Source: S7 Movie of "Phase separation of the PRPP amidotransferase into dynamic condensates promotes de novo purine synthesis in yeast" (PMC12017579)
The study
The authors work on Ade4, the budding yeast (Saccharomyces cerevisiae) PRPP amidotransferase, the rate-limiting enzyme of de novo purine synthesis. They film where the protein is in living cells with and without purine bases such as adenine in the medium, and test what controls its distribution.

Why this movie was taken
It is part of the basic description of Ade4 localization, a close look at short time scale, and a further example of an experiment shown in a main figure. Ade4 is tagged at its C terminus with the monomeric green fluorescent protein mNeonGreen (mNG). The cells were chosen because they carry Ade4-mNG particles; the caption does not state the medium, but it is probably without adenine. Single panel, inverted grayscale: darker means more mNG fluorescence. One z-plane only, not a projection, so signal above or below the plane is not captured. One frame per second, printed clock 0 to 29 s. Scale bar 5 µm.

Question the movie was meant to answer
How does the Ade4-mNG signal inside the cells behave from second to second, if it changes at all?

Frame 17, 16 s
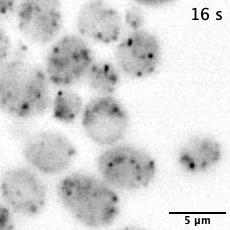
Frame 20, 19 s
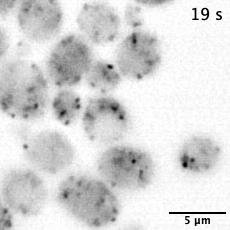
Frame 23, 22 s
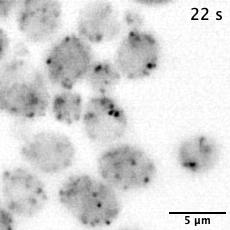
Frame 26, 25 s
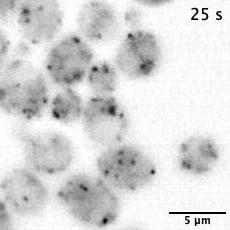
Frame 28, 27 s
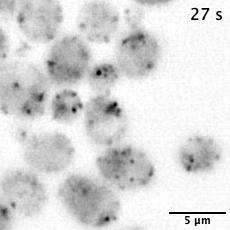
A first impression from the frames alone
Particles repeatedly crowd into one intense spot and resolve again without lasting fusion. Seen: two spots become one intense round spot at 20–21 s, then two touching particles and a third at 22 s. An intense round spot at 26 s gives way to a cluster at 27 s, one dominant spot at 28 s and two clear particles at 29 s. Known: liquid droplets that touch usually coalesce and relax to one sphere, although slow or surface-protected condensates may not. Inference: the particles may resist coalescence because of a gel-like or solid interior or a protected surface. Overlap in depth explains the images equally well.

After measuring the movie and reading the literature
Enzyme particles cross and part without lasting merger
In one yeast cell, bright dots of a purine-making enzyme seem to merge and split within seconds, but dots drifting past each other in a thin optical slice would look the same, so the film does not show whether they touch or resist fusing.

The test that would settle this, fast 3D imaging, does not exist for these cells, and a test of conserved mass fails because the merged spots are clipped. What follows is therefore limited.

Yeast cells short of adenine gather Ade4, the gatekeeper enzyme of purine synthesis, into small moving particles. In one cell, twice, several particles seem to crowd into one intense spot and come apart: two spots at 19 s, one at 20-21 s, three at 22 s, one at 26 s, two clear ones at 29 s. Drift is below a pixel and no frame repeats. The signal is far above noise. This part is seen.

Contact is not seen. The 'touching' pair lies 0.55 µm apart, while an isolated spot is about 0.43 µm wide. Most particles cannot be followed at one frame per second.

Would independent particles give this impression? Across the field 22 of 202 bright single spots were followed by a nearby pair. With the final mask the rate is 10.4% after, 9.0% before and 4.1% at unrelated times. Simulated non-interacting particles give 2-7% when spread evenly and 14% when spread unevenly, but the second also gives 9.1% at unrelated times. Reality lies between two imperfect nulls. Overlap and passage through the focal plane are sufficient in kind and the likeliest cause; a short-lived real association is not excluded. The paper describes the particles as moving in and out of focus, and its S1D Fig shows a similar event in another cell.

A weaker idea survives on other evidence. If every contact fused for good, a simulation leaves 9-63 of 220 particles after 20 min, even with mobility cut 16-fold. Instead, 2 of 2 mock minus-adenine movies keep their spot numbers for 22 min, the plus-adenine control has almost none, and Fig 1H plots a steady count. Within the 30-s movie the evidence is weak: raw counts fall 14%, much like the 13-24% fall in the fusing simulations, and stay level (71 to 74) only after correction for bleaching; brighter spots fall from 33 to 30 even then. Lasting fusion at every contact is thus unlikely, under a model without fission or new particles. Gel-like interiors, protected surfaces, fission and turnover are all untested here; hexanediol sensitivity speaks against a rigid solid. Condensates that stay separate are known, as in P granules.

Verdict: the observation is real and ordinary; it says nothing about material state.

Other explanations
1. Real contact without fusion, from a gel-like interior or protected surface (about 13%). FOR: no net loss of spots in S5 (16-27) or S6 (61-126) over 22 min; bleach-corrected S7 counts 71.2 then 73.7; with fusion at every contact a simulation leaves 9-63 of 220 particles at 20 min. AGAINST: raw S7 counts fall 67.4 to 58.2 (14%), close to the fall in the fusing simulations (13-24%, three runs), so within S7 the point rests on the bleach correction; the brighter class falls 33.1 to 29.8 even after correction. The model assumes contact at 0.11-0.20 µm, constant D, no fission and no new particles. Hexanediol sensitivity argues against a rigid solid. Interior and surface untested.
2. Fusion followed by fission, or dissolution and renucleation (about 9%): fits steady numbers and time symmetry; no mass test possible.
3. Permanent volume-conserving fusion (about 3%): the spots re-resolve, though a third particle entering focus could mimic this.
4. Drift or duplicated frames: excluded.

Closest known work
Nearest: PMC12017579 (source, opened): same particles and same kind of movie; reports motility in and out of focus. Left as new: only the modelled mismatch between expected encounters and steady numbers, unproven.
PMC8758715 (opened, commentary on Folkmann 2021): P granules stay separate, MEG-3 clusters as Pickering agents; other organism, tested mechanism.
PMC11788481 (opened): simulated kinetically arrested condensates that stay multi-droplet; theory.
PMC10104779 (opened): collisions of synthetic nuclear Corelet condensates nearly always coalesce; contrast case.
PMC10607852 (opened): fusion and fission of influenza A inclusions; warns that single planes and z-stacks can disagree.
PMC11920827 (opened): yeast proteasome condensates contact and release the nuclear membrane, not each other.
PMC8876316 (opened, review): Ade4 foci in nutrient-depleted yeast; no fusion data in passages read.

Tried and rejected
Mass conservation through the apparent merger: defeated by clipping, changing baseline and unstable Gaussian fits.
First null crashed; second was too bright; third matched counts but gave too few pairs; density-weighted null gave too many pairs at unrelated times.
Bright-spot trend as a fusion test: rejected, since the mid-brightness count stayed level in two of three fusing simulations (30.8 to 31.0, 34.2 to 33.2) and fell in one (31.5 to 23.9).
Fusing simulations were single runs per setting. Counts in S1, S3, S5, S6 come from compressed, clipped projections and serve only for trends.

